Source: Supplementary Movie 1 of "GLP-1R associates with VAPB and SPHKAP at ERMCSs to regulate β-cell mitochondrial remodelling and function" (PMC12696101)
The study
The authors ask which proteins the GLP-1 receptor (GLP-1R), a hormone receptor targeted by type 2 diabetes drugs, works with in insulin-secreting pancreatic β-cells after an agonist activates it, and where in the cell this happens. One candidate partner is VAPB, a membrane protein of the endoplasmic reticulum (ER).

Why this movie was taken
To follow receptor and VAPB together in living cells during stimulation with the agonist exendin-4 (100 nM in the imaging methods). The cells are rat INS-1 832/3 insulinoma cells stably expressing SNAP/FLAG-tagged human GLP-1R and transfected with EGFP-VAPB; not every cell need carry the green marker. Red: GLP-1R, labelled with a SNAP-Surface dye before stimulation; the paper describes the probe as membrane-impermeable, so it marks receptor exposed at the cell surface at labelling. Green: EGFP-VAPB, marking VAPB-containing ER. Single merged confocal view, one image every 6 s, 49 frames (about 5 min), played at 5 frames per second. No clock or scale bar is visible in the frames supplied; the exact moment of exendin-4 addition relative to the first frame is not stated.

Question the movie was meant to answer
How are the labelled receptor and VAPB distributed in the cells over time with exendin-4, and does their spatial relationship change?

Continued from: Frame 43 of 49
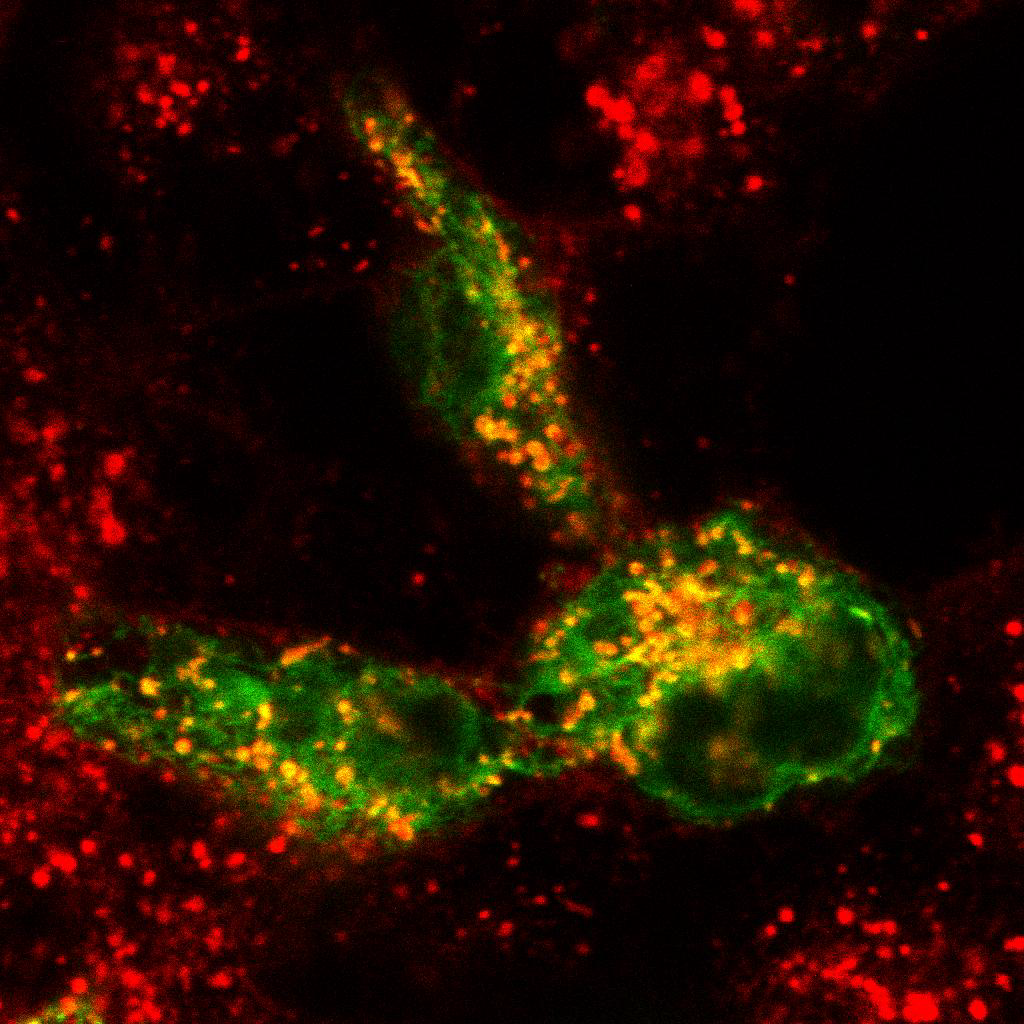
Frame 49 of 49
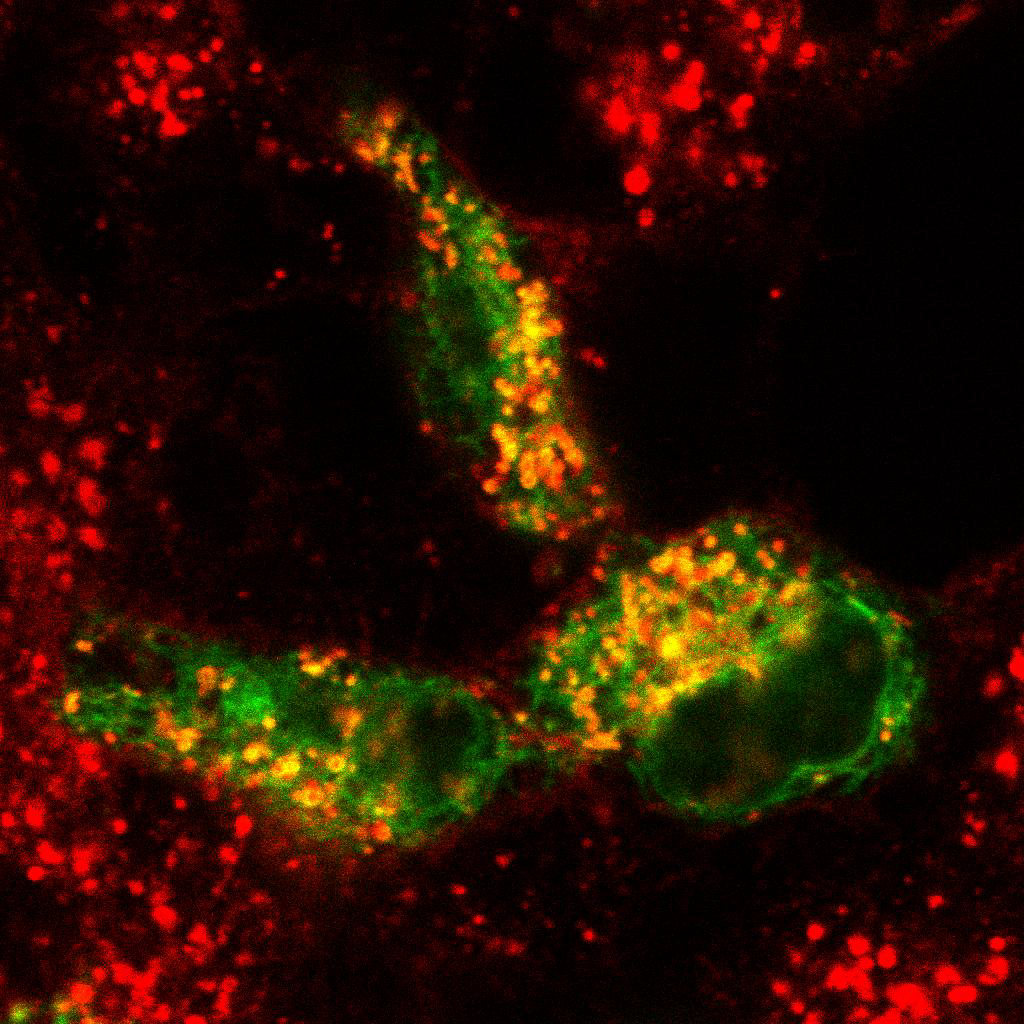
The system ends with GLP-1R mainly in endosomes and VAPB-rich ER still among them, about three and a half minutes after double-positive puncta first appeared. Endosome consolidation continues: in the upper cell these puncta grow larger and brighter and crowd beside the nucleus and into the lower end. In the left cell, rods come and go from frame to frame among rounder bodies, some ring-like, so they are transient, either short-lived tubules or chance overlap. The receptor-dominated patch at the left cell's upper margin becomes a cluster with some VAPB-rich parts, whereas several bodies at the upper cell's lower end remain receptor-dominated, so contact probably varies with endosome identity or age. The patch of bright VAPB with little receptor also persists in the left cell.

In the lower right cell, bodies keep reshuffling within the juxtanuclear pocket, while the VAPB-labelled ER around the far side of the nucleus holds few. VAPB contrast at receptor bodies is no longer growing and slips slightly here, where crowding and a receptor signal near its display limit make overlap harder to judge. VAPB thus concentrates where receptor endosomes gather without abandoning the rest of the ER. This supports agonist-linked ER–endosome contacts that could shape receptor sorting or signalling; an unstimulated control and a VAPB mutant unable to bind partners would test that.

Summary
Exendin-4 activates GLP-1R at the β-cell surface, and the cell then moves the receptor into endosomes, where it is known to keep signalling and be sorted. VAPB sits in the ER membrane and, in other work, grips partners on neighbouring organelles.

At the start, receptor lines plasma membranes, junctions and protrusions, VAPB fills a reticular ER, and a small receptor pool lies beside one nucleus. Little changes until about 48 s. By 72 s, surface receptor has broken into clusters and puncta in cells with and without EGFP-VAPB; in another β-cell line, exendin-4 likewise clusters the receptor, which then enters mainly through clathrin-coated pits (PMC6716783). Spots rich in both proteins appear at about 70 to 85 s, first near the edge of the lower right cell and within about 10 s in the upper cell, and by 108 s surface outlines are fading. By 144 s, all three VAPB cells carry many, and overlap reaches a plateau. From about 110 s to the end, receptor bodies enlarge, some become ring-like, and many crowd beside nuclei, probably through fusion and dynein transport. VAPB stays enriched among them, while the rest of the ER network persists.

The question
The spatial relationship changes clearly. At frame 1, receptor and VAPB are largely separate: receptor is at the surface and VAPB in the ER, and even the internal puncta carry no extra VAPB. At frame 13, VAPB at receptor puncta inside the VAPB cells is about 9% above its local surroundings; at frame 19 it is about 21% above, and from roughly 130 to 220 s about 25%, with two thirds of puncta enriched. It slips to about 18% in the last frame, where crowding and near-saturated receptor signal make overlap harder to measure. Receptor puncta in neighbours without EGFP-VAPB show almost no signal in the VAPB channel, so dye bleed-through does not explain the overlap.

The movie therefore answers the distribution question clearly, but the mechanism only partly. It cannot show direct binding, since a confocal merge cannot resolve a membrane contact. Agonist dependence is inferred, because the addition time and an unstimulated control are missing. Focal shifts and EGFP-VAPB overexpression may also affect the overlap.

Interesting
1. Endosomes differ in VAPB enrichment: some bodies remain receptor-dominated beside double-positive ones, as at the upper cell's lower end, and overlap in the old juxtanuclear pool lags behind that at the edge. Contact may depend on endosome age or identity. Confidence is moderate. Rab5, Rab7 and Rab11 markers with separate-channel tracking would test this.

2. Receptor bodies grow about equally with and without EGFP-VAPB, their apparent width rising by roughly 16 to 18% from 108 s to the end, so extra VAPB does not visibly limit consolidation. Elongated bodies are somewhat commoner in VAPB cells, about a quarter against a sixth, which could reflect tubulation or just touching bodies in crowded cytoplasm. Confidence is moderate for size and low for shape. Z-stacks after VAPB knockdown, wild-type rescue and rescue with a binding-deficient mutant, matched for receptor level, would test this.

3. VAPB enrichment follows receptor clustering by no more than about half a minute, in the same order from cell to cell, and starts near one cell's edge, so contacts may form on very young endosomes. VAPB in ER away from receptor falls by about 9% in the upper cell and does not fall in the other two, so the contacts draw on only a small part of the pool. Confidence is moderate for timing and low for the upper cell's dip, which a focal shift could explain. Blocking dynamin, adding a general ER marker and photobleaching EGFP-VAPB at contacts would test both.

